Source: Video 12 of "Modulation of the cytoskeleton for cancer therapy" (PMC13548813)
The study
The author develops computer vision software to measure microtubule and other cytoskeletal dynamics in living cells, including cancer organoids grown from patient tissue in Matrigel, with the aim of studying drug response.

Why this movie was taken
It is cited in the methods for labelling organoids. Cells are transduced with lentivirus carrying EB1ΔC-2xEGFP, a marker of growing microtubule plus ends, and selected with blasticidin, tuned so that only a fraction of cells is labelled. The movie is a single greyscale panel; brighter means more marker. No drug treatment is mentioned. The tissue of origin is not stated (the passage is about prostate organoids, but rectal ones were also grown). The general protocol is spinning disk confocal, 60× water objective, one image every 0.5 s for 1 min; the 120 frames fit this, but it is not confirmed for this file. No clock or scale bar is visible in the frames supplied.

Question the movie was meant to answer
How well can microtubule ends be seen in labelled cells of an organoid, and what do they do over time?

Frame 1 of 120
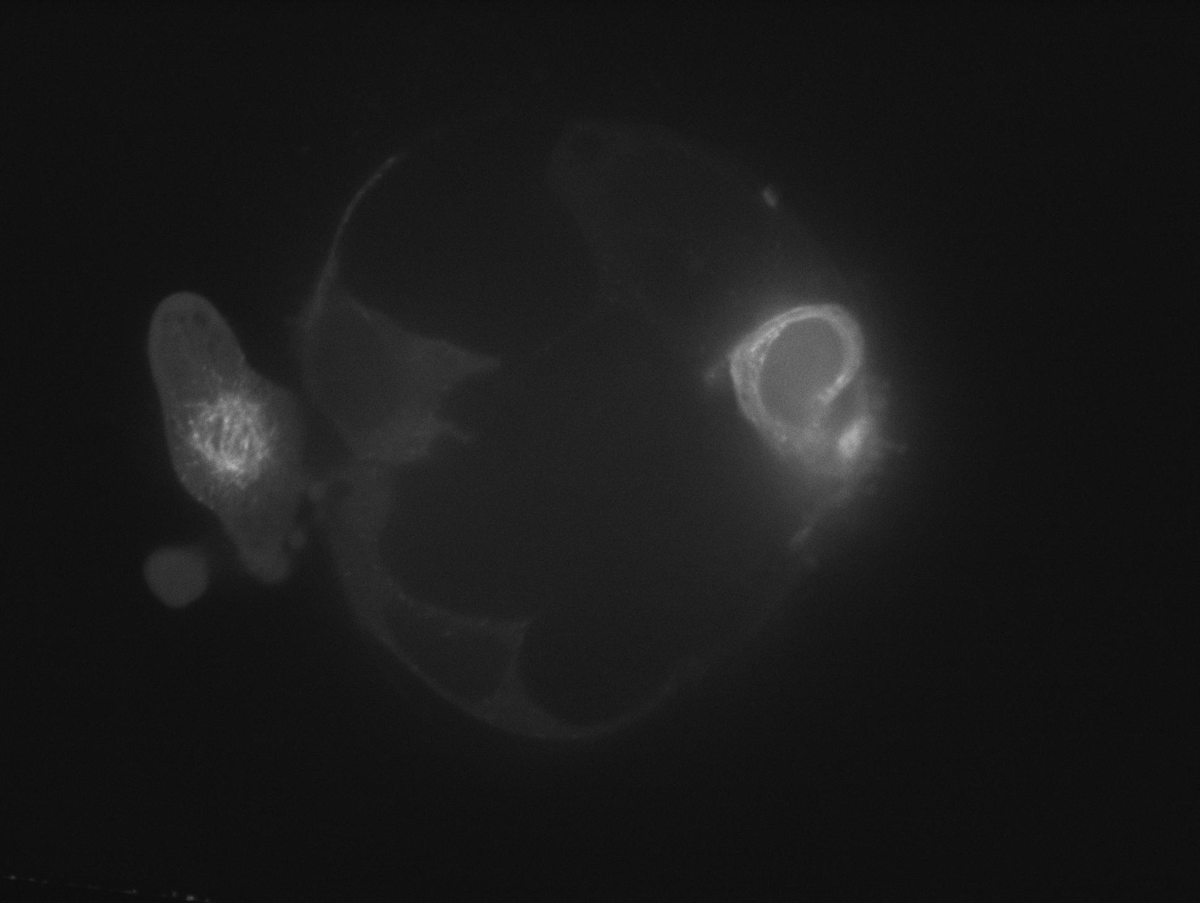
This is a patient-derived organoid, a ball of epithelial cells normally held in Matrigel. Inside each cell, microtubules grow and shrink by adding or losing tubulin at their plus ends. EB1ΔC-2xEGFP recognises the freshly added, GTP-like lattice behind a growing end, so growing microtubules normally carry short comets that vanish when growth stops. The movie probes where the comets form and how they move, in a tissue where only some cells express the marker.

Expression is clearly mosaic. Most wall cells are faint, with thin cytoplasm bordering large dark spaces that could be lumen, vacuoles or unlabelled cells. One faint wall cell, beside the brightest cell, nevertheless shows a small star of streaks around a single point, probably its centrosome. An elongated cell attached to the organoid's outer edge has the most readable array: bowed strands fill an oval in its middle and draw together at a bright focus toward its shorter end, with fine streaks fringing the oval. That resembles a mitotic spindle with astral microtubules, although the cell is not rounded and a cage around a hidden nucleus could look similar. The small round body beside it has only diffuse marker, so it may be a bleb or cell fragment.

On the opposite side, a very bright cell curves around a smooth, dimmer compartment, perhaps its nucleus or an engulfed body. Its marker follows bands more than separate comets, probably because high expression coats microtubule sides, as EB1 overexpression does in HeLa cells (PMC3520847), although out-of-focus light also blurs it.

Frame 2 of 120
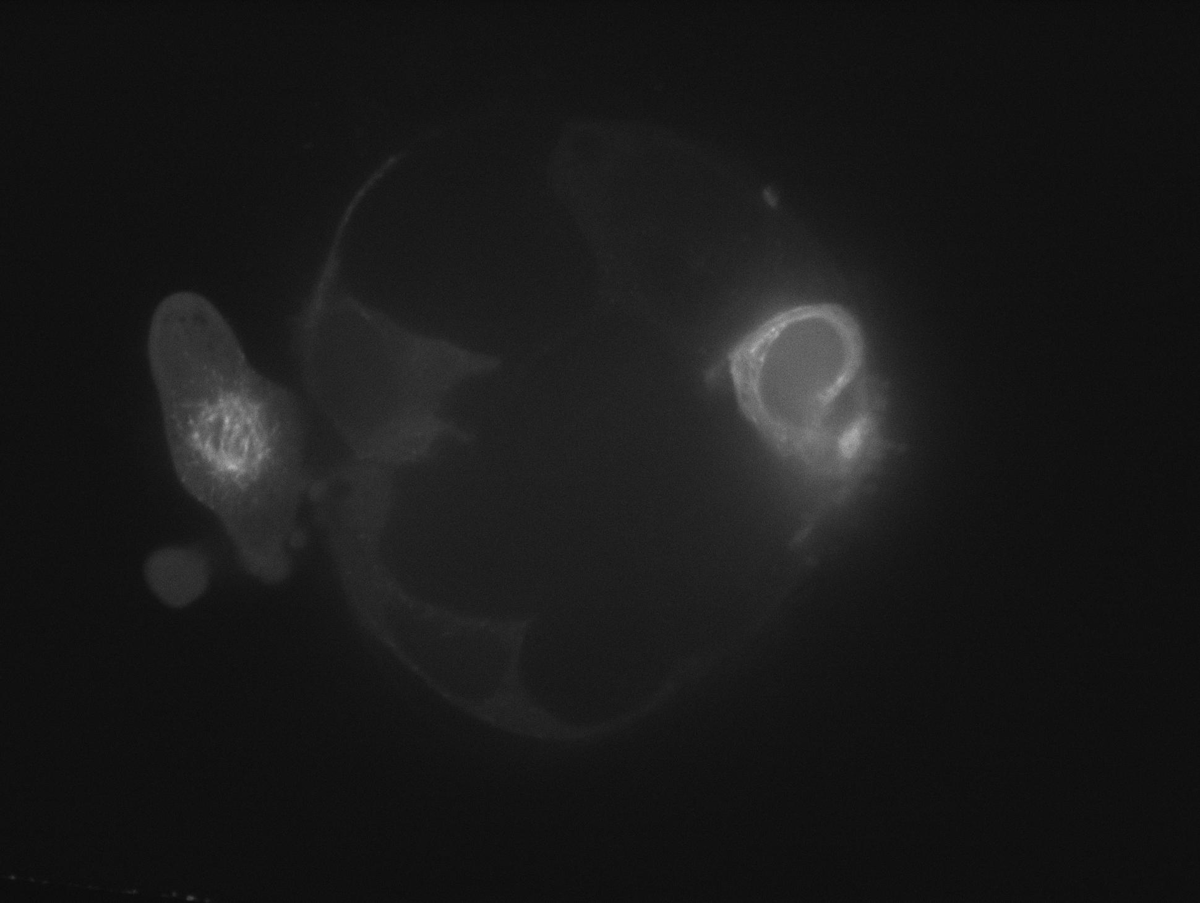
The organoid's cells hold their shape and position over this interval, probably about half a second, so any change here should come from the microtubules inside them rather than from cell movement. In the elongated outer cell, the marked streaks keep the same crowded central arrangement, with only slight differences in their fine pattern. That fits growing ends advancing a very short distance: EB1 comets in other cultured cells typically travel at roughly 10-20 µm per minute, or 0.1-0.2 µm in half a second. A single pair of frames cannot separate such a step from noise or give a direction, so the choice between an organising centre and a spindle stays open.

In the bright cell, the curved bands and the compact bright patch persist, while small speckles along the inner band look slightly rearranged. The persistent bands fit marker on the microtubule sides, with some growing ends possibly moving among them.

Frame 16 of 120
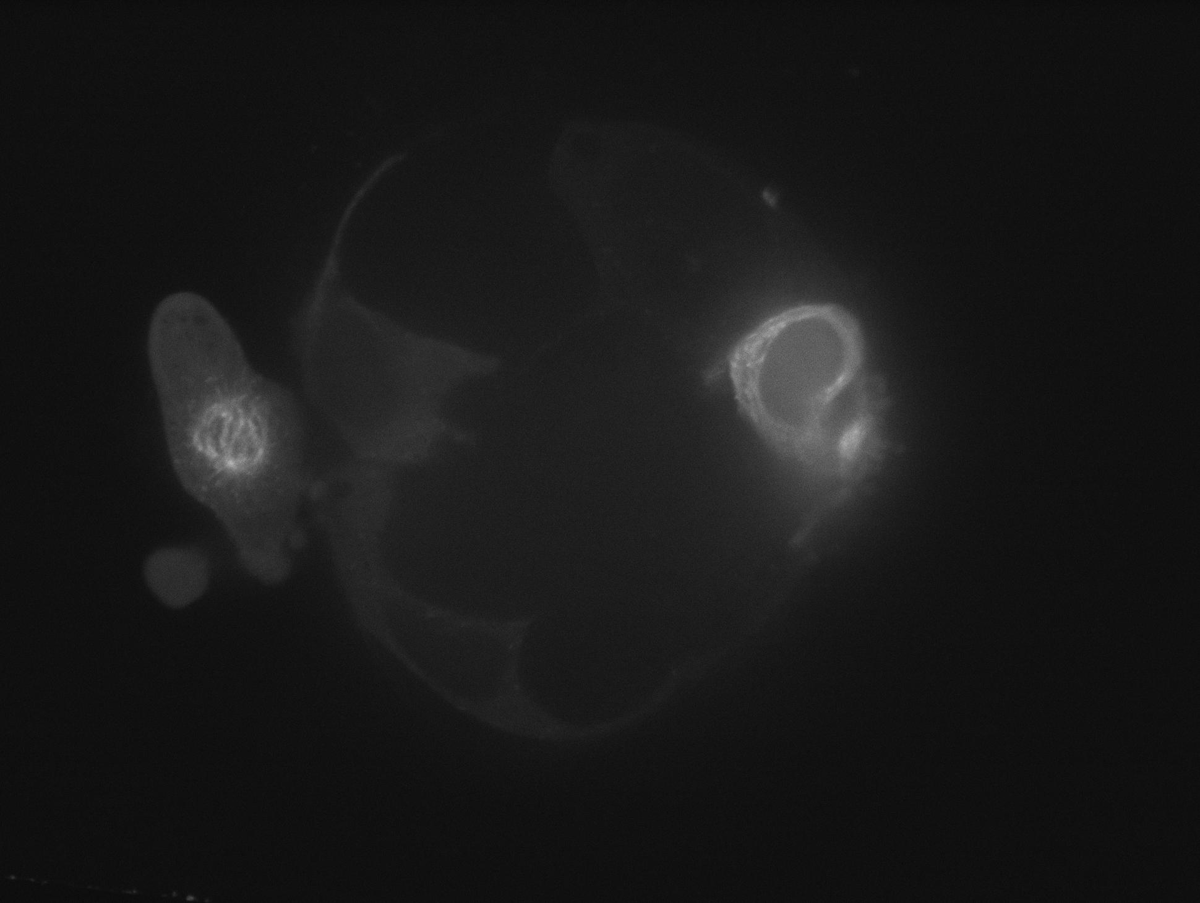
The elongated outer cell keeps a spindle-like array standing while microtubule ends grow out of it. Over this interval, about 7 s if the presumed rate holds, the bowed bundles of the oval stay recognisable: they enclose narrow dark gaps, draw together loosely toward the cell's longer end and meet tightly at the bright focus toward its shorter end. Around the oval, short comets move almost only outward into the cytoplasm. Persistent bundles with an outward-growing fringe fit a mitotic spindle whose longer-lived bundles lie between two poles while astral ends explore the cytoplasm. I therefore favour a spindle, though chromosomes are unlabelled and a cage around an interphase nucleus could still look similar.

In the faint wall cell beside the bright cell, comets move mostly away from one point that stays put, as expected of an aster around a centrosome in a cell that is probably in interphase.

In the bright cell, speckles along the inward-facing bands keep changing position while the bands and smooth compartment hold their shape. Plus ends thus seem to grow along a longer-lived, curved microtubule network. The organoid wall stays still, so these changes do not come from tissue movement.

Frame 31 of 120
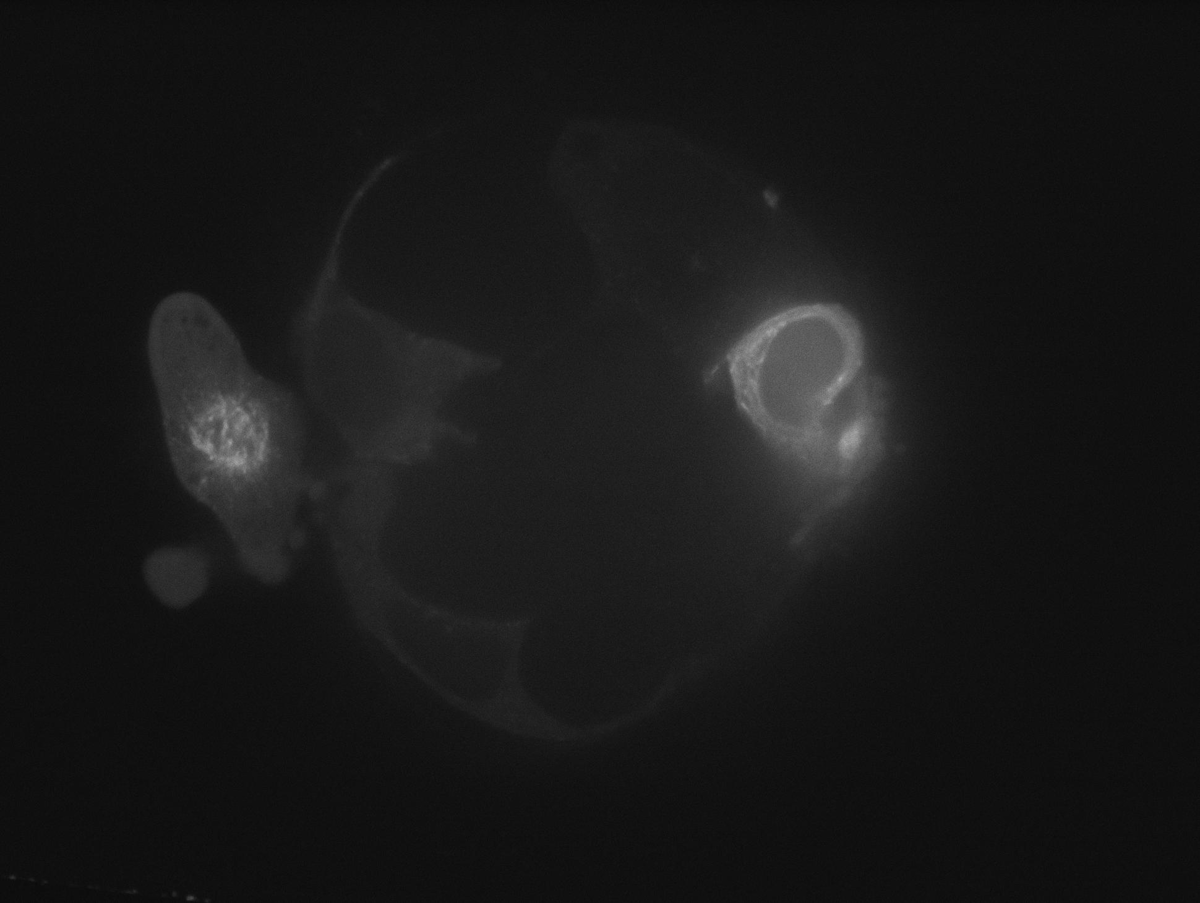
The elongated outer cell keeps its spindle-like array: over probably 7-8 s the bright focus toward the cell's shorter end and the bowed bundles persist, while finer streaks among them are replaced. The bundles shift and bend slightly but remain recognisable, so they outlast individual comets, which appear and leave at the array's edge, mostly outward. That difference in lifetime fits bundled spindle fibres, perhaps kinetochore fibres, beside short-lived astral ends. No poles separate, and a perinuclear cage cannot be excluded without a chromosome label.

The bright cell shows a microtubule end entering its short process, which points into the organoid. Near the end of the interval, a bright streak appears partway along the process and starts toward its tip, which fits a plus end growing outward. The curved bands persist while the speckles along them rearrange, as before.

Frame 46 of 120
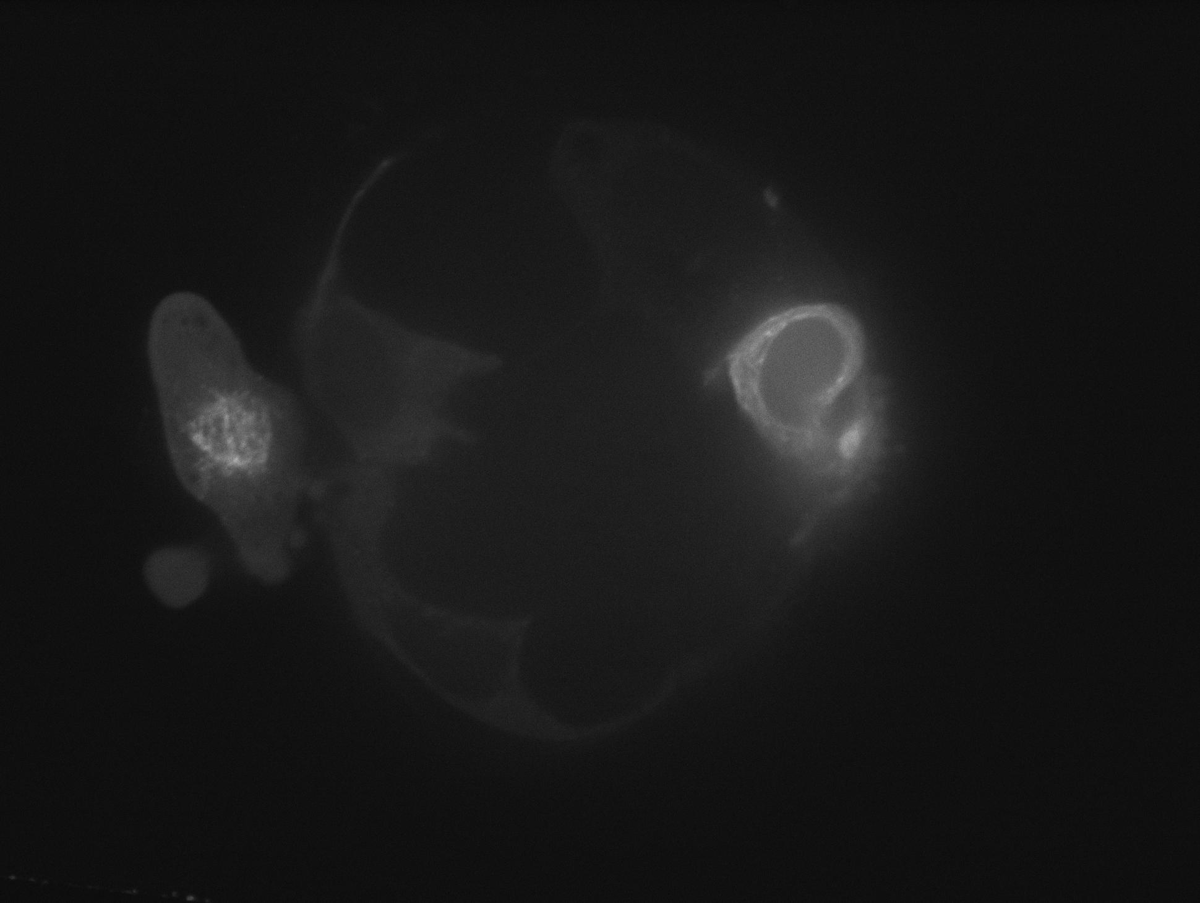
A plus end appears to grow to the tip of the bright cell's short process: the streak that entered it advances steadily, reaches the tip by about two thirds of the way through this interval, then fades. Movement along one line followed by loss of the marker fits growth that ended at the tip, so the process probably contains at least one microtubule with its plus end outward.

The elongated outer cell holds its array in place over probably 7-8 s. The bright focus toward the shorter end stays where it was, with bundles running from it through the oval and a fringe of short streaks outside. No smooth nuclear compartment is visible in this cell, unlike the dimmer body in the bright cell. A spindle that has replaced the nucleus remains my preferred reading over a cage lying over a hidden one. The poles do not separate.

The bright cell's bands and compact patch persist. Labelled cells dim slowly and smoothly, as bleaching would produce, so this does not report less microtubule growth.

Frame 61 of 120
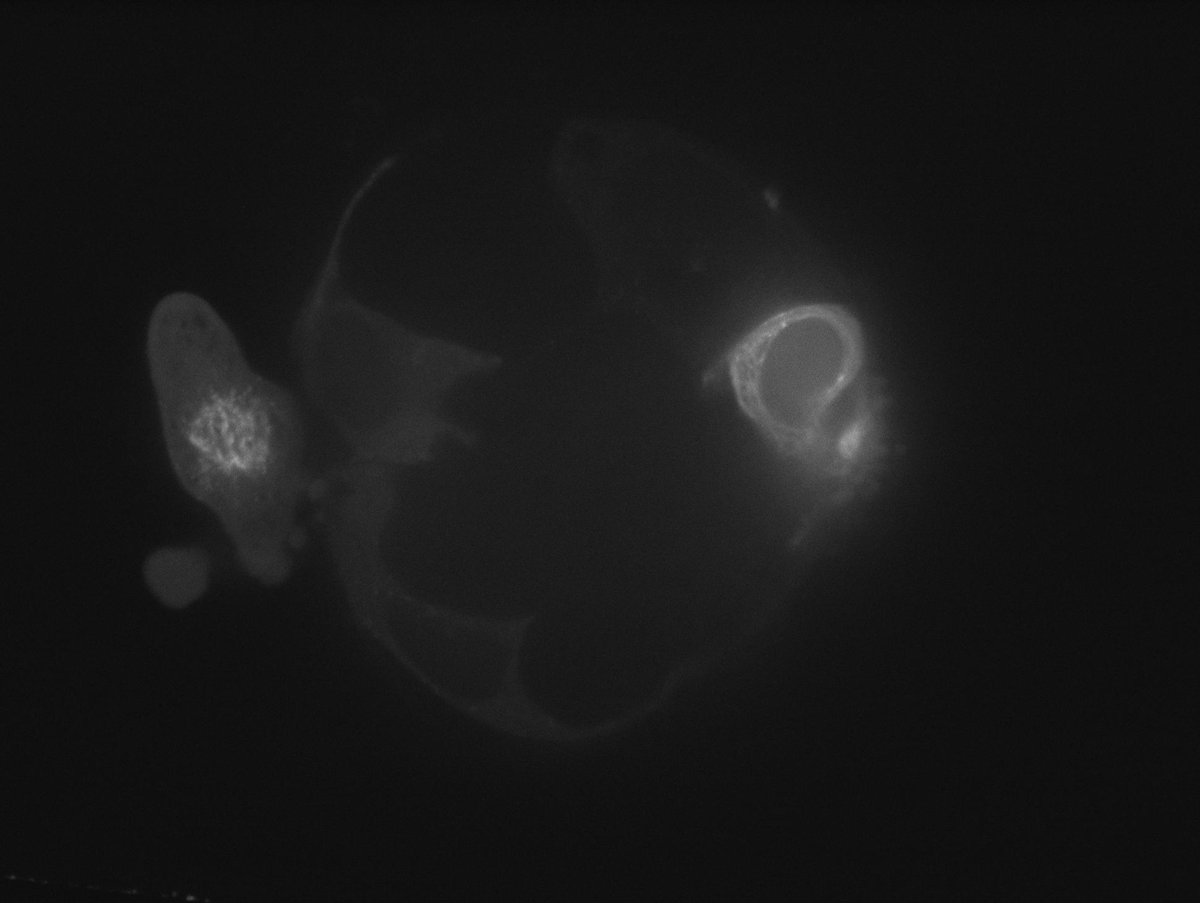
The elongated outer cell keeps its array in place while plus ends leave its edge. Over probably 7-8 s, the bundles through the oval stay largely recognisable and still meet at the focus toward the cell's shorter end, and their strands now lean slightly compared with the start. A clear fringe points outward, especially toward the cell's longer end, and most of its comets move away from the oval. The array does not lengthen or split, so this looks like a standing spindle with astral growth, although a cage remains possible.

In the bright cell, a bright point on the band beside the smooth compartment has stayed at one place since the start, and it brightens in the second half of this interval. A comet at typical speed should have travelled several micrometres by now. A crossing or bundle of coated microtubules is therefore likely, and the brightening may be growing ends passing through it. Not every speckle here can be counted as a growing end.

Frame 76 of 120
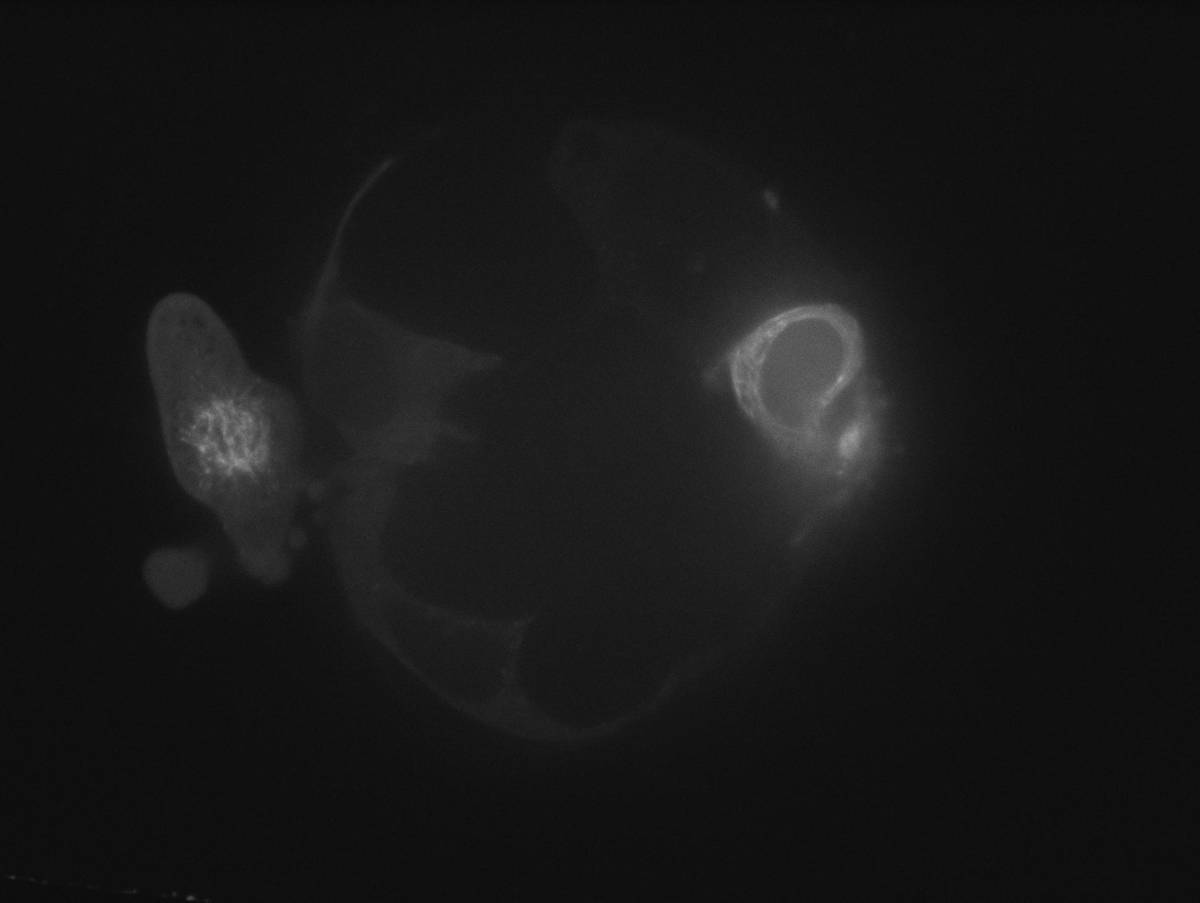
The elongated outer cell sends a group of microtubule ends toward its cortex on the side facing away from the organoid. These streaks leave the corner of the oval and move outward through the interval, probably 7-8 s, while others fan out toward the cell's longer end. Such outward growth fits astral microtubules, which in other cells link spindle poles to the cortex and help orient division. Inside the oval, the bundles persist and the focus toward the shorter end is still the brightest point, though less dominant, with a second spot near it. That leaves a spindle as the better reading, perhaps tilted, over a cage around a hidden nucleus. The lack of pole separation decides little: in other cells, metaphase lasts many minutes, against probably under 40 s so far.

In the bright cell, the fixed point on the band beside the smooth compartment remains in place, too long for a moving comet. A second, fainter point brightens farther along that band but barely moves, so it also looks more like a bundle or crossing than a growing end.

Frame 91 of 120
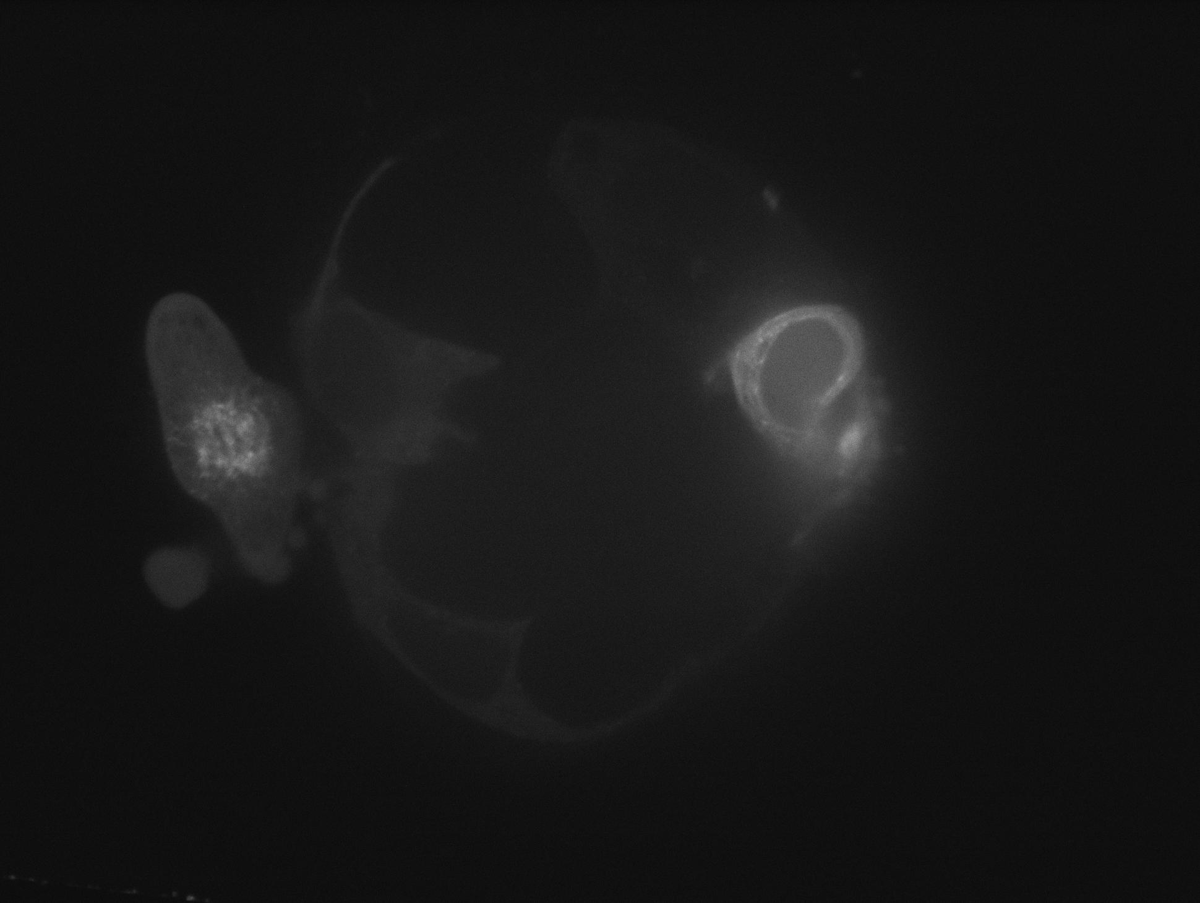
The elongated outer cell rearranges the bright end of its array. Over probably 7-8 s, the focus toward its shorter end fades while a second bright spot grows beside it on the organoid-facing side, until the two are about equal. The strands inside the oval lean further than at the start. A spindle turning or tilting through the focal plane could do this, as could new bundling within a cage; poles still do not separate. The streaks heading away from the organoid advance close to the cell cortex, as astral ends would.

In the bright cell, another streak appears partway along the short process and moves toward its tip, a second likely episode of plus-end growth outward in the same process. The point beside the smooth compartment loses the extra brightness it gained earlier but stays where it was, which favours a lasting bundle or crossing. Speckles still rearrange along the inward-facing bands, which hold their curve.

